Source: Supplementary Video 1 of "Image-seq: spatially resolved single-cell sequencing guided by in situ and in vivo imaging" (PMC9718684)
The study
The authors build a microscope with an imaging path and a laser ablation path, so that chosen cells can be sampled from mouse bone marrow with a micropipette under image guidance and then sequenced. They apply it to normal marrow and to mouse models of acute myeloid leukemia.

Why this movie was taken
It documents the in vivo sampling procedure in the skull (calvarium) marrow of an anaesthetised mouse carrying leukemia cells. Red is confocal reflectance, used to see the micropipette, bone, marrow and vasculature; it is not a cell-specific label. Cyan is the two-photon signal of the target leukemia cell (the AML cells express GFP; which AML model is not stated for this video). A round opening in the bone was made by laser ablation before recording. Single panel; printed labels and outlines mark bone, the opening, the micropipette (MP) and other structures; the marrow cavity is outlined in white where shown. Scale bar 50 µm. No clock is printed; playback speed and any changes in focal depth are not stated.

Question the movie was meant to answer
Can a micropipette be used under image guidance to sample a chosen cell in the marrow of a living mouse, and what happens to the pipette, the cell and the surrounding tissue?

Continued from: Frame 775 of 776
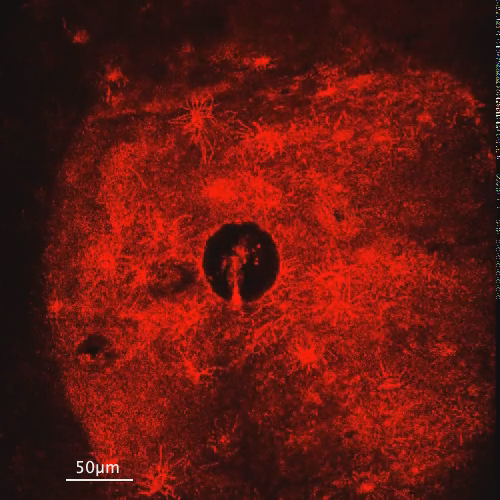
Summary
The calvarium encloses soft, perfused marrow in mineralised bone threaded by osteocytes, and leukemia cells lodge in that marrow among other cells. At frame 1, laser ablation had already opened a shaft about 57 µm wide. By frames 185–199 the focal plane had very probably descended through the osteocyte network into the cavity and reached a compact GFP-expressing cell. The cell kept returning at one site (frames 211–241), so it was held in place and not circulating; its disappearances were losses of focus. The pipette appeared in the marrow plane by frame 413. By frame 439 its tip was about 10 µm from the cell's centre, and the cell sat about 3 µm nearer the pipette side relative to bone, probably because entry deformed the marrow. Within a few frames of the aspiration label (frame 515) the cell crept toward the tip, reaching about 4 µm by frame 537, and its GFP was gone by frame 539 without refocusing. The bone swayed by a few micrometres while the pipette was parked (frames 657–681). Withdrawal (by frame 723) moved nearby marrow about 3 µm in the direction of the retreating pipette. The view then rose back to outer bone (frames 753–775).

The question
Partly. The movie clearly shows that a pipette can be guided through bone to within a few micrometres of a chosen leukemia cell in a living mouse (frames 413–439). Removal of that cell is very likely: it moved toward the tip (frames 519–537), vanished while bone, marrow and a second GFP-channel speck about 27 µm away stayed visible (frame 539), and did not reappear after withdrawal (frame 749). Capture is not proven, because GFP was never seen inside the lumen; lysis or displacement remains possible, as does co-aspiration of neighbours. The surrounding tissue showed only local disturbance, with no visible collapse or spreading bleed, but reflectance cannot assess viability or small vessel injuries.

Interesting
1. The leukemia cell crept about 2.5 µm under suction, then was lost within about four frames, while marrow within 30 µm shifted by less than 1 µm. Adhesion, matrix or crowding may anchor the cell and its neighbours, but gradually rising pressure or partial clogging could look the same. Confidence is low to moderate. In other work, blocking CXCR4 mobilised some AML cells while many stayed in the marrow (PMC6446728). Record pressure with the movie and compare cells after blocking integrins or CXCR4.

2. Osteocytes beside the cavities show combs of processes directed at the marrow (frames 245, 315, 657). These probably are canaliculi linking bone to marrow or vessels. I am fairly confident of the orientation, but not of its function or any link to leukemia. Test with canalicular dye, vessel labelling and healthy controls.

3. Marrow filled the cell's site without a lasting visible gap, yet withdrawal moved nearby marrow and left a dark patch where the tip had been, and the shaft, nearly empty at frame 1, held reflective material at frame 775. Pulling the glass out may disturb marrow more than taking one cell, drawing blood or tissue into the shaft; shadow, residual glass or debris is possible. Confidence is moderate for the movement and low for the cause. Label vessels and leukocytes, use a pipette without suction as control, and reimage over hours to days.

